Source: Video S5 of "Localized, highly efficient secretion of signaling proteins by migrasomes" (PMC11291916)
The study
The authors work mainly with cultured L929 (mouse) cells. Migrasomes are large vesicular structures that form on retraction fibers, the thin membrane tethers at the trailing edge of migrating cells. The authors study how secretory proteins and their carriers relate to these structures, using fluorescence and electron microscopy.

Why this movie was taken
To follow Myosin-5a, an actin-based motor protein, in cells with and without GLPG0187, a broad-spectrum integrin receptor antagonist used to inhibit migration. The cells stably express mCherry-Myo5a (yellow) and T4-BFP (cyan; tagged Tspan4, a membrane protein used to show migrasomes). There are four panels: top row control, bottom row 10 μM GLPG0187; left column mCherry-Myo5a alone, right column the same field merged with T4-BFP. Live imaging on fibronectin-coated dishes, one frame every 10 min, printed clock (HH:MM) from 00:00 to 04:50. Scale bar 20 µm.

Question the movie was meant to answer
How is Myosin-5a distributed within the cell over time, and does this differ between control and GLPG0187-treated cells?

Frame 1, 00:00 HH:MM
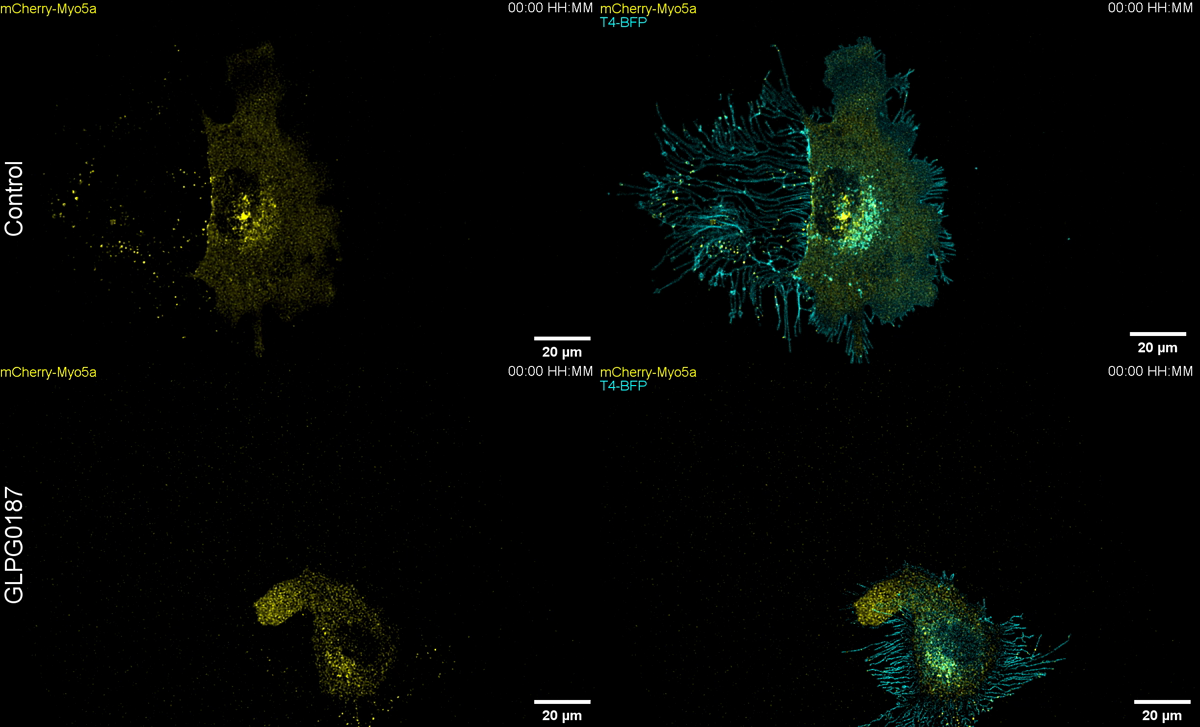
The control cell is polarised as if migrating. It has a broad lamella on one side of the nucleus, while its rear edge has pulled away from the fibronectin and left a wide fan of Tspan4-marked retraction fibers. Integrins normally provide the grip for this: the front spreads on new adhesions while old attachments hold the trailing membrane as thin tethers, on which migrasomes can swell. Myosin-5a walks along actin, usually toward the barbed ends, and carries vesicles. The test is whether its distribution depends on integrin-based migration.

In the control cell, Myosin-5a already occupies four places: a diffuse cytoplasmic pool, probably largely motor without cargo; a bright juxtanuclear cluster beside Tspan4-rich vesicles; a row of puncta along the rear edge next to the nucleus; and many puncta among the fibers, some tens of micrometres behind the rear edge. The outer puncta could be carriers that entered the fibers or material already held in migrasomes; one frame cannot tell.

The GLPG0187-treated cell is smaller and less spread, with one blunt lobe and shorter fibers around much of its body, some running out of the field. It too has a juxtanuclear Myosin-5a cluster among Tspan4-rich vesicles, but its brightest motor signal fills the lobe, and only about fifteen puncta lie on the visible fibers. These fibers may come from partial loss of spreading, or from movement before treatment, rather than ongoing migration.

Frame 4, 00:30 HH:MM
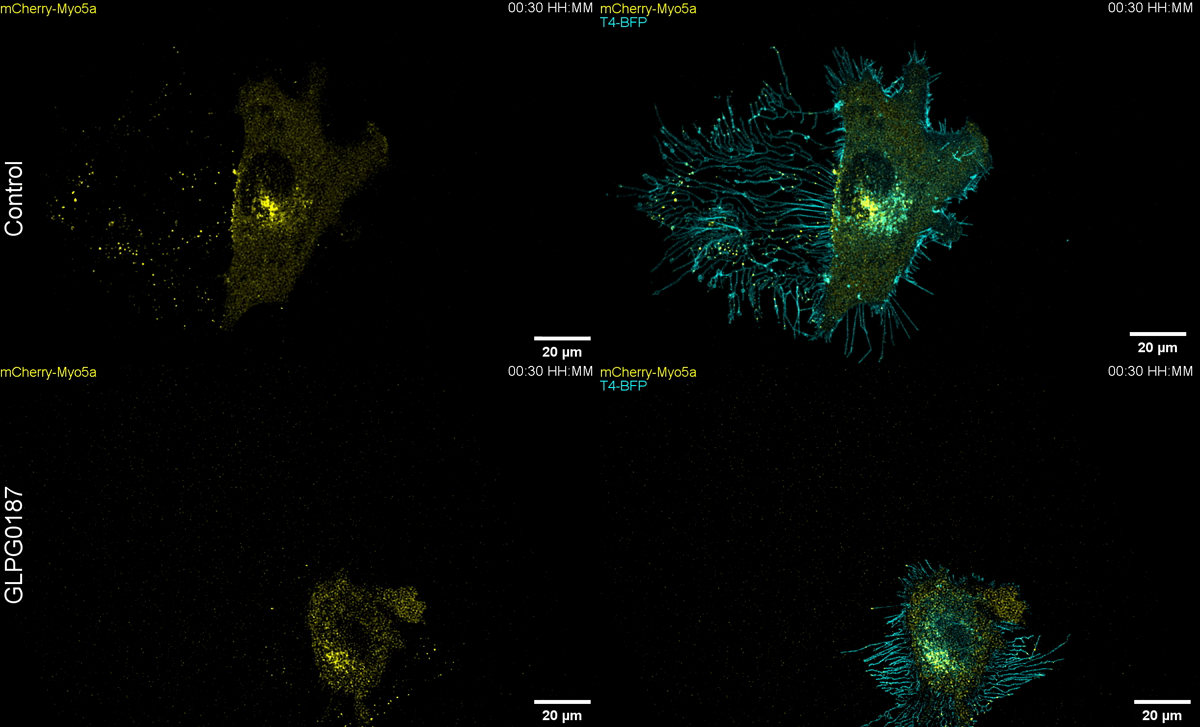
The control cell is migrating: its rear edge has advanced roughly 10 µm while the older outer fibers stay anchored, so the tethers behind it lengthen. Its broad front has been reshaped into narrower lobes, and side regions that withdrew have left new Tspan4-marked fibers.

Myosin-5a puncta still line the retreating rear, many at fiber bases, where carriers could enter the tethers, and the fibers just behind the edge hold more of them than at the start. Ten-minute sampling does not show entry itself, and actomyosin contraction or simple trapping could also gather them at the edge. Many distal puncta keep their positions, which favours material held in fibers or migrasomes over carriers in steady transit. The juxtanuclear pool briefly spread beside the nucleus, then compacted.

The GLPG0187-treated cell still remodels its edge: its blunt lobe withdrew and another emerged on the opposite side, while the body hardly moved. Protrusion therefore continues, probably without enough integrin grip to pull the cell forward. Its Myosin-5a stays mainly in the body and lobe, with no comparable row of puncta at the edge.

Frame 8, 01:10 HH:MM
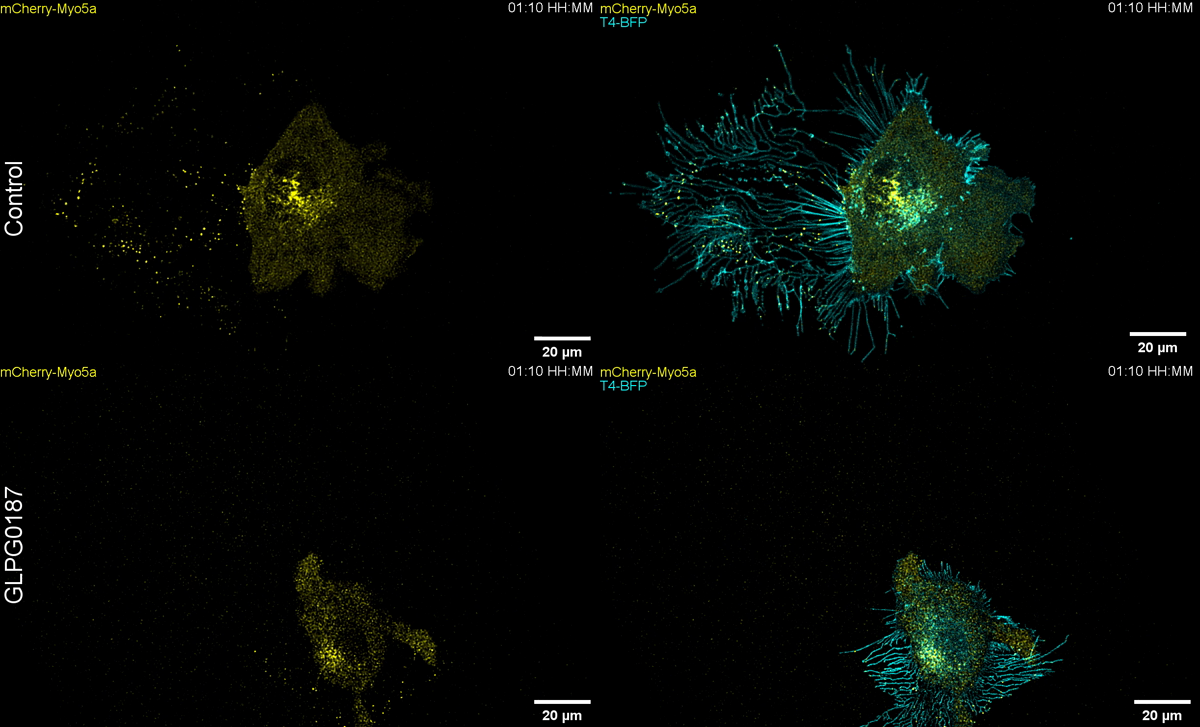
The control cell is steering its migration. The old front lobe withdrew, while a broad, thin lamella grew out beside it from a small bulge at 00:40. This lamella carries diffuse Myosin-5a but little Tspan4; the withdrawing edges bear the bright Tspan4 fibers. The nucleus and juxtanuclear Myosin-5a pool followed forward. At the rear the middle moved only a few micrometres, but both corners pulled in, mostly after 01:00, probably as adhesions there let go, leaving new fibers that converge on the cell.

The row of Myosin-5a puncta along the rear has thinned while puncta across the fiber field have risen by about a quarter. This fits edge material passing into, or being left in, the tethers; active walking is not resolved. Distal puncta again hold their places. Part of the fan is already failing: between 00:40 and 01:00 one tract of older fibers turned from continuous tubes into rows of Tspan4 beads, which suggests that the tethers broke and that what remains there has lost its link to the cell.

The GLPG0187-treated cell put out and withdrew lobes on several sides within 10–20 minutes, without moving its body. These lobes fill with Myosin-5a but little Tspan4, and few puncta appear outside, so the motor reaches protrusions without accumulating on fibers.

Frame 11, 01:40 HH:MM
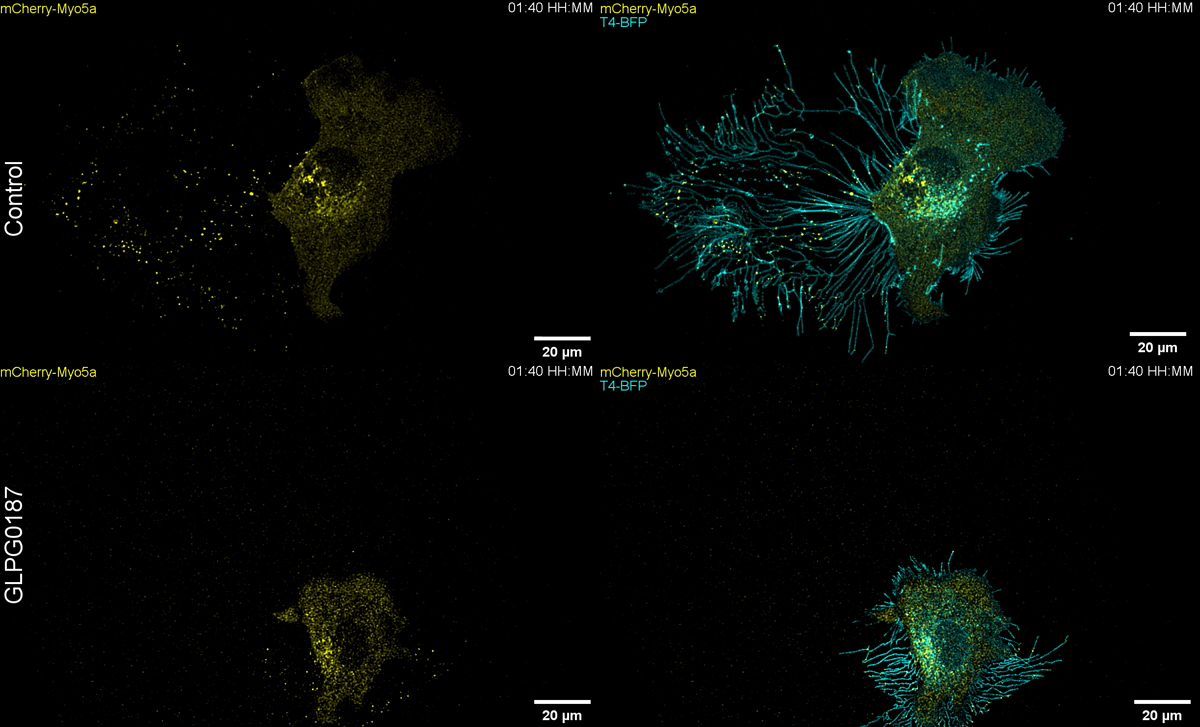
The control cell turns again and pulls its rear into a point. The lamella that led at 01:10 broke into lobes and mostly withdrew, leaving short Tspan4-marked fibers, while a small bulge beside it became a broad new lamella after 01:20. The rear tip advanced roughly 10 µm, probably as contraction drew the trailing membrane together between adhesions.

The nucleus moved forward relative to the juxtanuclear Myosin-5a pool, part of which now lies behind it, facing the fibers, and is more broken up; the pool is also set clearly rearward of the Tspan4-rich vesicles. A bright Myosin-5a punctum just outside the rear tip follows the tip by 3–4 µm between 01:20 and 01:40, then trails as the edge pulls ahead of it. This fits material drawn along on a tether and then left in it by retraction, though it does not show how the punctum reached the tip.

The GLPG0187-treated cell withdrew its side lobe and shifted protrusion around its body, again without translocating. Its Myosin-5a stays mostly within the body, with a few puncta among the nearby fibers.

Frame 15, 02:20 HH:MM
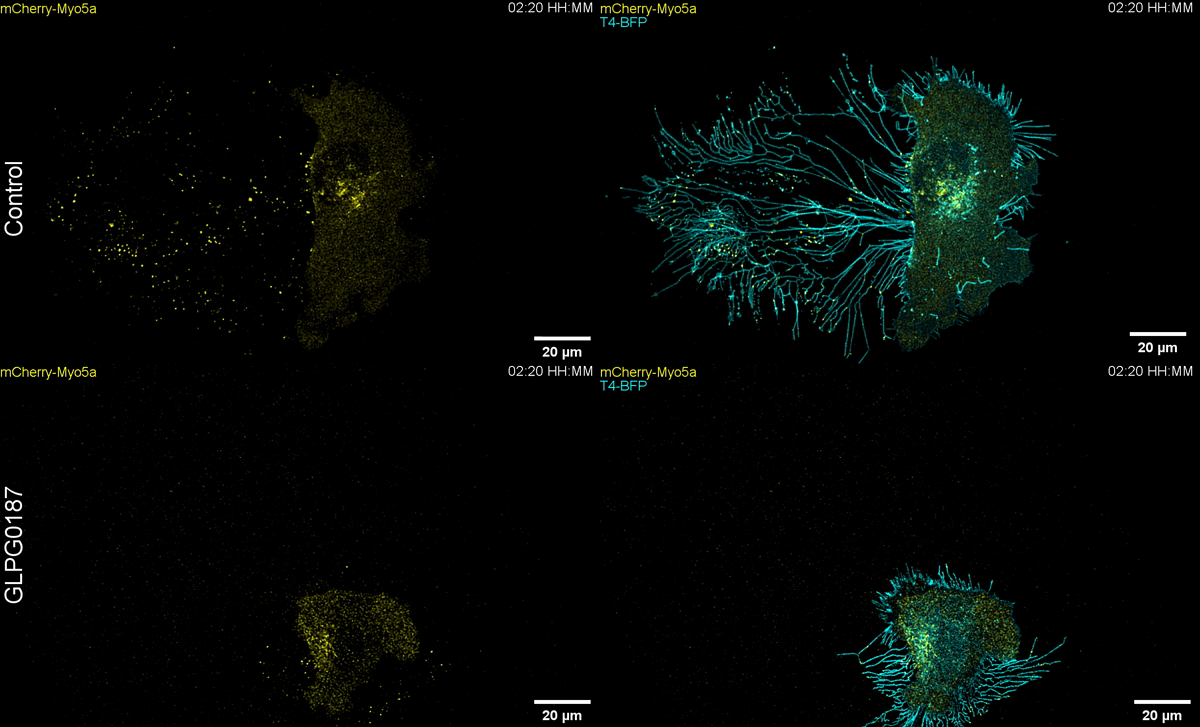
The control cell finishes pulling in its rear point and shifts protrusion again. The rear advances roughly 10 µm, mostly by 02:00, then stalls as a nearly straight edge. The former leading lamella narrows and withdraws, leaving Tspan4-marked fibers, while from 02:10 thin lamellae spread along the cell's lower flank. Bright Tspan4 strands now lie within that outline, so the cell is probably spreading back over fibers it left earlier.

The juxtanuclear Myosin-5a pool scattered toward the rear at 01:50, then moved forward and regrouped beside the nucleus, while puncta again line the stalled rear edge. The bright punctum from the old rear tip stays put as the gap to the edge widens, strengthening the case for retention on fibers.

The GLPG0187-treated cell swings protrusion from one side to the other and back without translocating. Its large lobe of 02:10 filled with Myosin-5a, but by 02:20 had withdrawn to leave short Tspan4 fibers almost free of puncta. Making a fiber by retraction is therefore not enough, here, to load it visibly with Myosin-5a.

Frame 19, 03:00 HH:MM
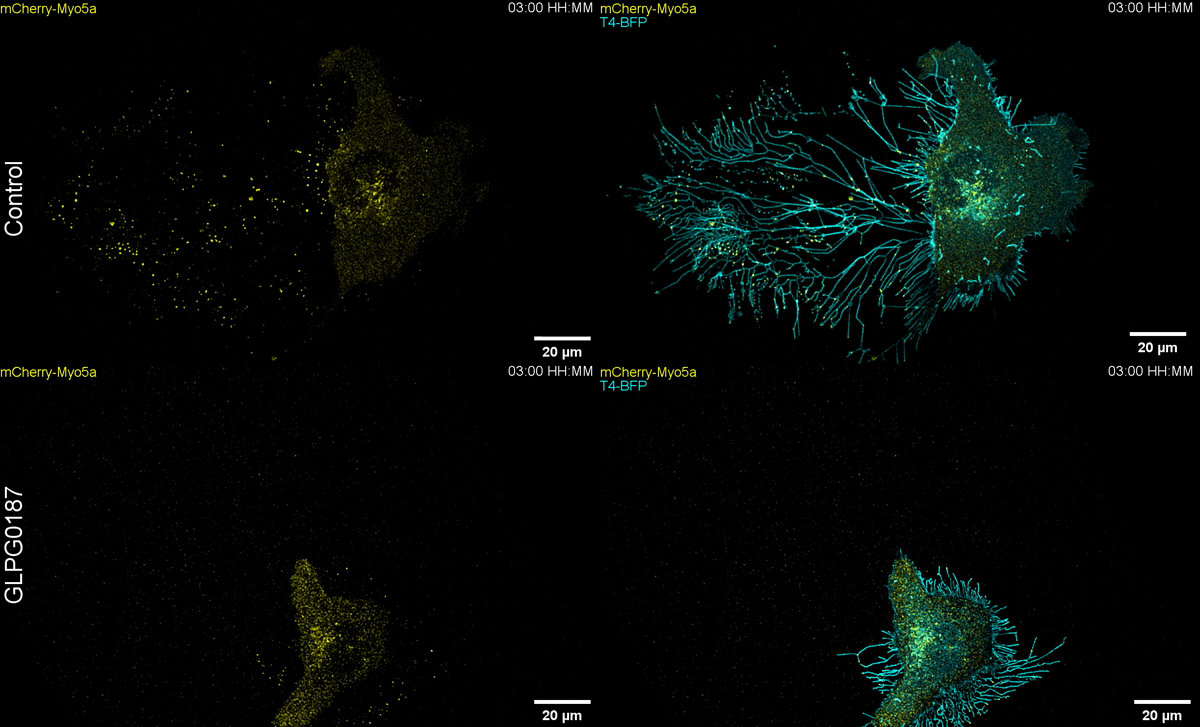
The control cell opens a new front. A small bulge beside the nucleus grows into a broad, thin lamella by 03:00, a narrow arm extends along one flank, and the rear edge creeps forward several micrometres. At the opposite flank, two leg-like extensions stretch out by 02:50, then collapse within ten minutes, probably because their adhesions failed under contraction. They leave fine, Tspan4-dim fibers with only sparse Myosin-5a, including a faint remnant at one tip.

The juxtanuclear Myosin-5a pool loosens toward the rear at 02:40, then regroups. Several puncta that lined the stalled rear edge at 02:20 now appear on fibers just behind it, again consistent with retraction leaving edge material in tethers, though walking from the cell body is not excluded. Distal puncta hold their places.

The GLPG0187-treated cell withdraws a lobe, makes and loses another, then stretches into two opposed arms with little net body movement. Myosin-5a fills both arms, but outside puncta stay few, so it reaches protrusions without building up on the surrounding fibers.

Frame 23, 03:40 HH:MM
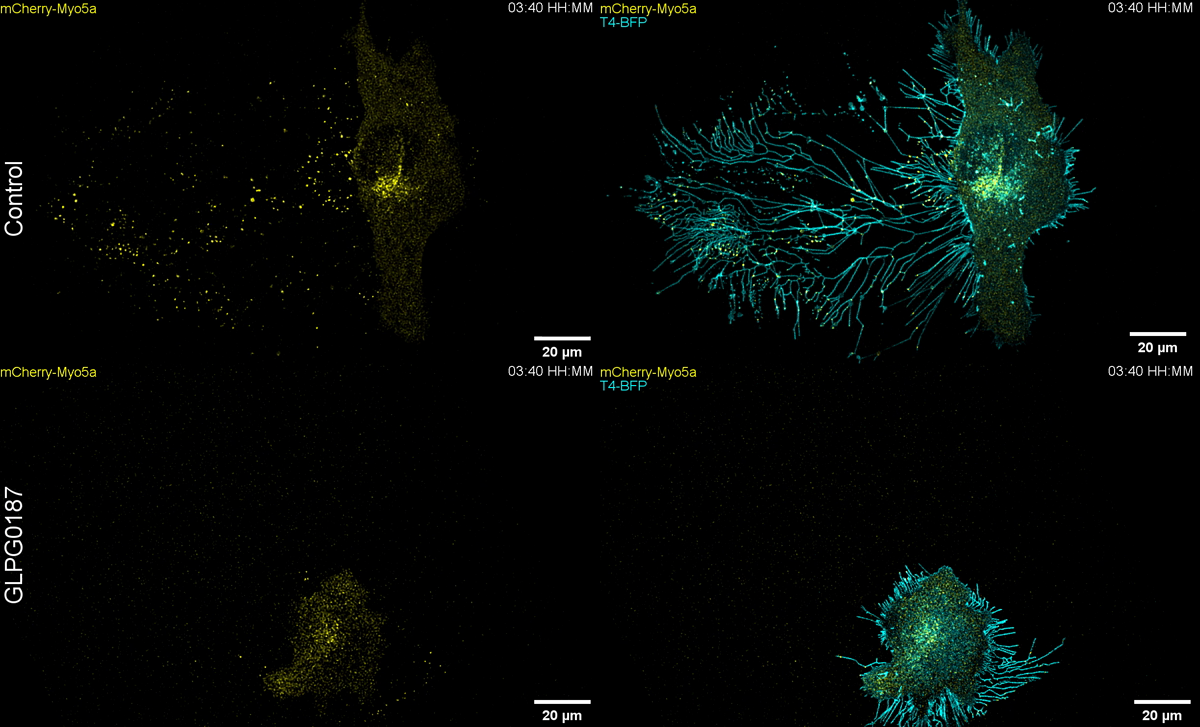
The control cell gives up its leading lamella and stretches across its old direction of travel. The lamella splits into lobes by 03:10–03:20 and is mostly withdrawn by 03:30, leaving short Tspan4-marked fibers with little Myosin-5a. Meanwhile the flank arm lengthens and a second arm grows from the opposite flank, probably redistributing protrusion and adhesion.

The rear edge beside the nucleus still advances roughly 10 µm. Myosin-5a puncta crowd this edge at 03:10, then become numerous on the fibers just behind it, again favouring edge material left in or entering tethers over uniform loading of every new fiber. Distal puncta stay put. By 03:40 the juxtanuclear pool is compact again, with a streak along the nucleus.

The GLPG0187-treated cell loses both arms by 03:10 and cycles through new lobes without net translocation. Myosin-5a fills these lobes, but puncta outside remain few.

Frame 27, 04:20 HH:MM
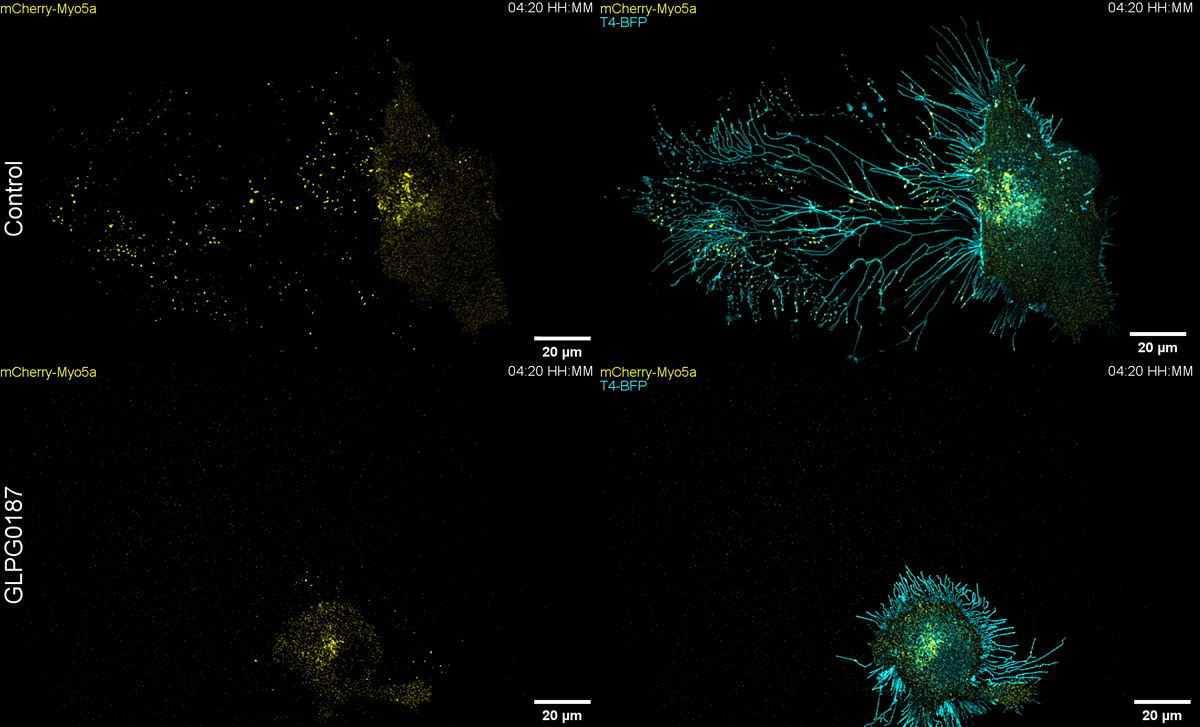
The control cell resumes forward migration by rebuilding a front opposite its fibers. One flank arm shortens, leaving long Tspan4-marked fibers with few Myosin-5a puncta, while a thin bulge on the front side at 03:50 becomes a broad lamella by 04:10, then extends obliquely. The other flank's tip withdraws and the rear edge advances several micrometres, probably as the new front grips and contraction pulls in the sides. At the oldest, outermost part of the fan, fine fibers that were still continuous at 03:40 have broken into beads, so detachment is spreading through the trail.

From 04:00, the juxtanuclear Myosin-5a pool loosens toward the rear, and its granules again separate from the Tspan4-rich vesicles, which lie more toward the front. This places motor-bearing material near the fiber bases, perhaps by rearward carrier transport, although advance of the nucleus and edge would also change their spacing. Puncta already on the fibers mostly stay put.

The GLPG0187-treated cell rounds up and moves its lobes from one side to the opposite side without clear net translocation. Its Myosin-5a gathers beside the nucleus and fills the new lobe, and at 04:10 a radial streak runs from the cluster to the fiber-bearing edge. This could be a track of carriers or a fold in the cell; the motor remains sparse among the fibers.

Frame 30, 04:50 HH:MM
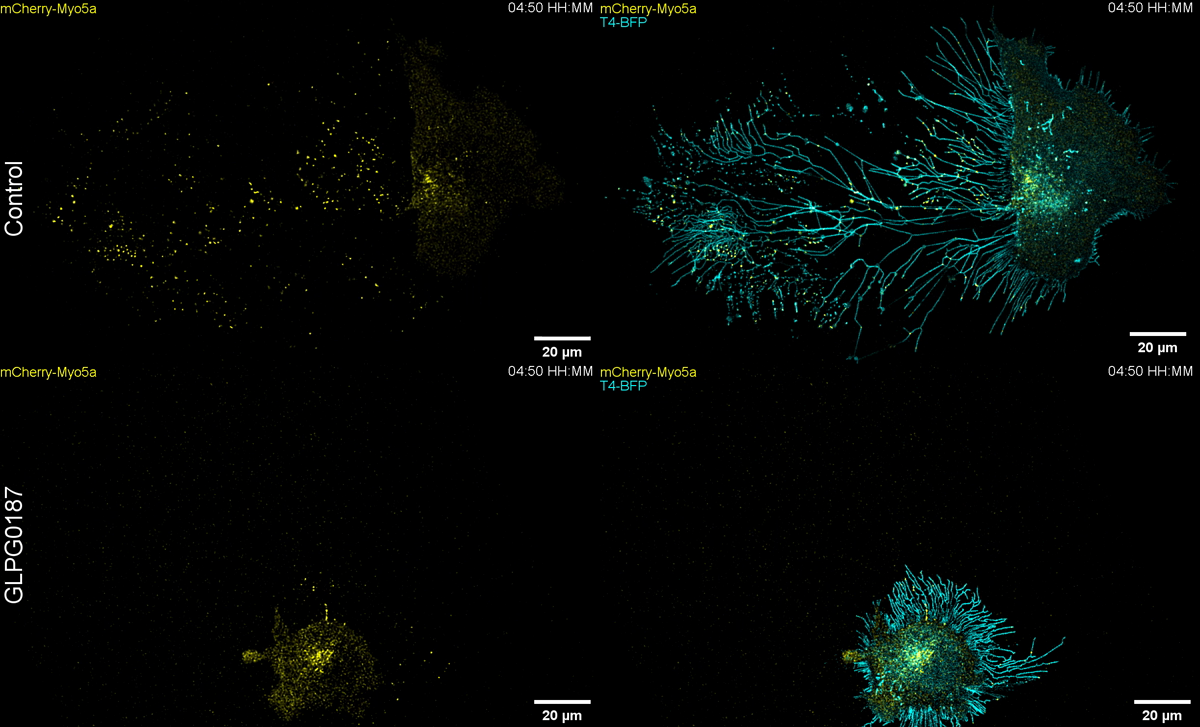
The control cell now migrates directly away from its fibers: its front tip extends roughly 20 µm into a broad, pointed lamella and its rear edge advances about 10 µm. The flank lobe withdraws by 04:30, probably after losing adhesion, leaving Tspan4-marked fibers with few Myosin-5a puncta.

Puncta that sat at the rear edge at 04:20 now lie on fibers just behind it, while distal ones hold their places. The juxtanuclear Myosin-5a pool still faces the fibers, with Tspan4-rich vesicles ahead of it, but it dims to roughly 60% together with the diffuse cytoplasm. Puncta on the old fibers keep their brightness, so bleaching is unlikely to be the main cause, and total motor signal on the fibers does not rise, so export cannot account for the loss. A thinner cell body or a focal plane closer to the substrate is more likely.

The GLPG0187-treated cell loses its side lobe, then makes a large one opposite by 04:40 that collapses to a small Myosin-5a-containing remnant. Meanwhile one edge draws back about 9 µm, lengthening the fibers there, and the nucleus follows by several micrometres: its clearest retraction so far. A few Myosin-5a puncta line up on those fibers just outside this edge, in line with the streak seen at 04:10, although most motor stays in the body. In both cells, then, puncta appear on fibers where an edge steadily retracts; whether the motor walks there remains unresolved.

